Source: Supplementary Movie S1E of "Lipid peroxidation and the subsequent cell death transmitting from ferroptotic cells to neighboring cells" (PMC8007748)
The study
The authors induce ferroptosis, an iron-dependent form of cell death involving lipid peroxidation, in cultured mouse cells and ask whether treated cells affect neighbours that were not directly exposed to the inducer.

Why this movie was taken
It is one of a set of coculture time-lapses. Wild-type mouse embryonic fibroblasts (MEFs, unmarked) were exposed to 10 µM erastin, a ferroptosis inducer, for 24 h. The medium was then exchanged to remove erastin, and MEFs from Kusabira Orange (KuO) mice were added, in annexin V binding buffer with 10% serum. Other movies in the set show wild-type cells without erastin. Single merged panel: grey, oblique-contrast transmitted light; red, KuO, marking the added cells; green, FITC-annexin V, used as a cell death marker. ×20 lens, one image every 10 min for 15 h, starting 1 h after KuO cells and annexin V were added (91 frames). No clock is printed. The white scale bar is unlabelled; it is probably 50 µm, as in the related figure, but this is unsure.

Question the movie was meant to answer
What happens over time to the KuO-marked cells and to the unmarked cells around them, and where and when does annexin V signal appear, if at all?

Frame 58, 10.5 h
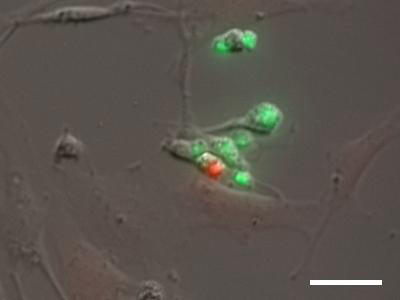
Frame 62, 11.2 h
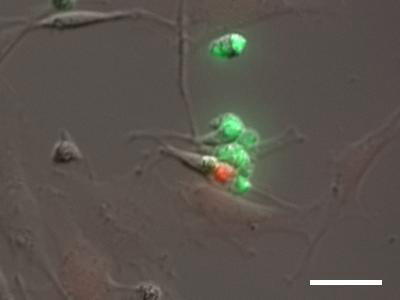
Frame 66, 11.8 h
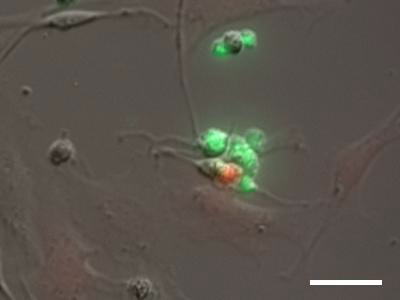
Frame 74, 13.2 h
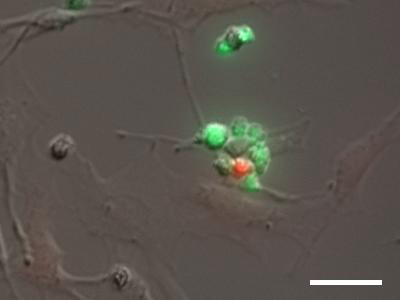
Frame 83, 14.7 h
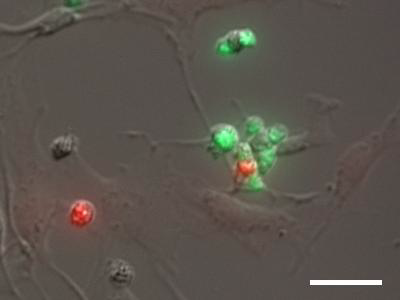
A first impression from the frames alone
An added, never-erastin-exposed fibroblast collapses among corpses, yet keeps its KuO and shows no clear annexin V for about 6 h. The frames show a cell that was angular and motile for hours. It loses its extensions between about 10.0 and 10.5 h, becomes a bright ball and never respreads. Rounding of unmarked neighbours early in the movie reversed within about 1.5 h. Retained soluble KuO argues against membrane rupture. Inference: the cell is in a prolonged pre-rupture state, or in non-lytic death passed on by contact. Detachment, residual erastin and mechanical crowding are not excluded. A long interval between collapse and rupture would matter because annexin V or rupture counts would miss transmitted death.

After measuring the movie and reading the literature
Collapsed bystander cells stay unstained for hours
In four films of orange fibroblasts added to fibroblasts already dying of ferroptosis, all six orange cells followed through collapse kept their colour and showed no clear death stain, four of them plainly so for about 4 to 8 hours, although nobody has tested how, or whether, they were dying.

What cannot be tested comes first. The movies carry no entry dye, lipid probe or inhibitor, and no collapsed cell was seen to rupture or turn green. They show a shape and a missing stain, not a cause.

Fibroblasts that never met erastin were seeded onto fibroblasts that had. The S1E cell the reader picked goes from elongated to compact between 10.0 and 10.5 h and never respreads, the last step of a slow condensation. Its green equals that of its surroundings, so glow from corpses hides any weak stain.

Other movies give cleaner cases. All 6 KuO cells tracked through collapse, in 4 of 4 erastin fields, lack clear annexin V; 4 of them, in S1D and S1F, are away from glow and stay so for 3.7 to 8.5 h. Three of those four read slightly greener than their surroundings, but the S1D cell did so before collapse too. The S1D cell keeps about 95% of its KuO. Neither control field has a lasting collapse; one early ball in S1A respreads. The stain worked: an unmarked S1F cell turns green meanwhile, and overlap shows yellow.

The simplest reading is an early stage of transmitted ferroptosis. Treated fibroblasts round before dye entry, and annexin V comes late in erastin ferroptosis. Several results argue for caution. The S1C cell rounded and recovered before its final collapse. Fig. S9E shows many bright KuO balls without visible lipid-peroxide signal, and a few round ones without erastin. Retained KuO does not exclude small pores. One unmarked S1E cell rounds unstained as well, another KuO cell beside the same corpses stays flat, and an early S1E KuO body may be stained.

The paper already calls this cell dying and labels red, non-green cells dead in Fig. 6, though death was assessed with annexin V. The passages read do not mention the missing stain. Its flow gate counts double-negative cells as alive, so attached cells of this kind could be missed; yet bulk annexin V in KuO cells does rise, so this is a stage or a subset. Residual erastin is unlikely from the no-cell control.

Verdict: a repeatable detail of a reported event, on few cells in chosen fields. New is only the single-cell duration in untreated recipients. An entry dye, ferrostatin and longer imaging would decide.

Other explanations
1. Living, rounded or detached cells stressed by layer, buffer or light. For: KuO kept, reversible rounding in S1C, round KuO bodies in the 0 µM culture of Fig. S9E. Against: none of the lasting collapses occurs in 2 controls in the same buffer; vacuoles, detachment. 0.3.
2. Apoptosis-like death. For: shrinkage, KuO kept. Against: annexin V normally binds early in apoptosis; 4 clean cells lack it for 3.7-8.5 h. 0.1.
3. Engulfment hiding the surface. For: S1E cell is wedged in. Against: S1D and S1F cells are isolated. 0.05 for S1E.
4. Probe or display failure. Against: late green onset and yellow overlap. Weak staining remains possible, given the small green excess. 0.1.
5. Residual erastin. Against: no-cell erastin wells add no lipid peroxide or death. Carry-over in cells untested. 0.1.
6. Crowding. Against: S1D cell is not crowded. 0.05.
7. Collapse without stain is general, not specific to recipients. For: one unmarked S1E cell contracts and rounds, green at most 3 from frame 55 to 90. Compatible with the best explanation. 0.5.

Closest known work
Nearest: PMC12500960 (opened by keyword): in erastin ferroptosis annexin V rises late (12-18 h), after early small-dye entry. Same: annexin V lags membrane damage. Differs: directly treated cells, bulk measurement.
PMC8007748 (source, opened): the same cells, called dying; missing stain not stated in passages read.
PMC8167089 (opened in part): single NIH-3T3 cells given erastin or RSL3 round before propidium iodide entry. Differs: treated cells, no annexin V interval in passages read.
PMC11947162 (opened by keyword): contact-dependent ferroptosis of untreated bystander HeLa cells, scored by DRAQ7. Differs: no annexin V interval in passages read.
PMC10987646 (abstract only): NINJ1 in ferroptotic rupture.
Left as new: single-cell times (at least 3.7-8.5 h in 4 clean cells) of unstained collapse in cells never given inducer.

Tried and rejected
S1E alone as proof: rejected, glow. "No green above local glow": narrowed, since 3 of 4 clean cells have a small excess, no larger than in the S1D cell before collapse. Signal hidden by red: rejected. Probe exhaustion: rejected. Engulfment as general cause: rejected. KuO retention as proof of an intact membrane: rejected, small pores possible. Sudden collapse: rejected. Contact as sufficient: rejected. The KuO ball at S1E frame 83 floats through one frame and was not counted. Tests that cannot be run here: entry dye, inhibitor, caspase or lipid reporter, longer imaging, collapse rate.

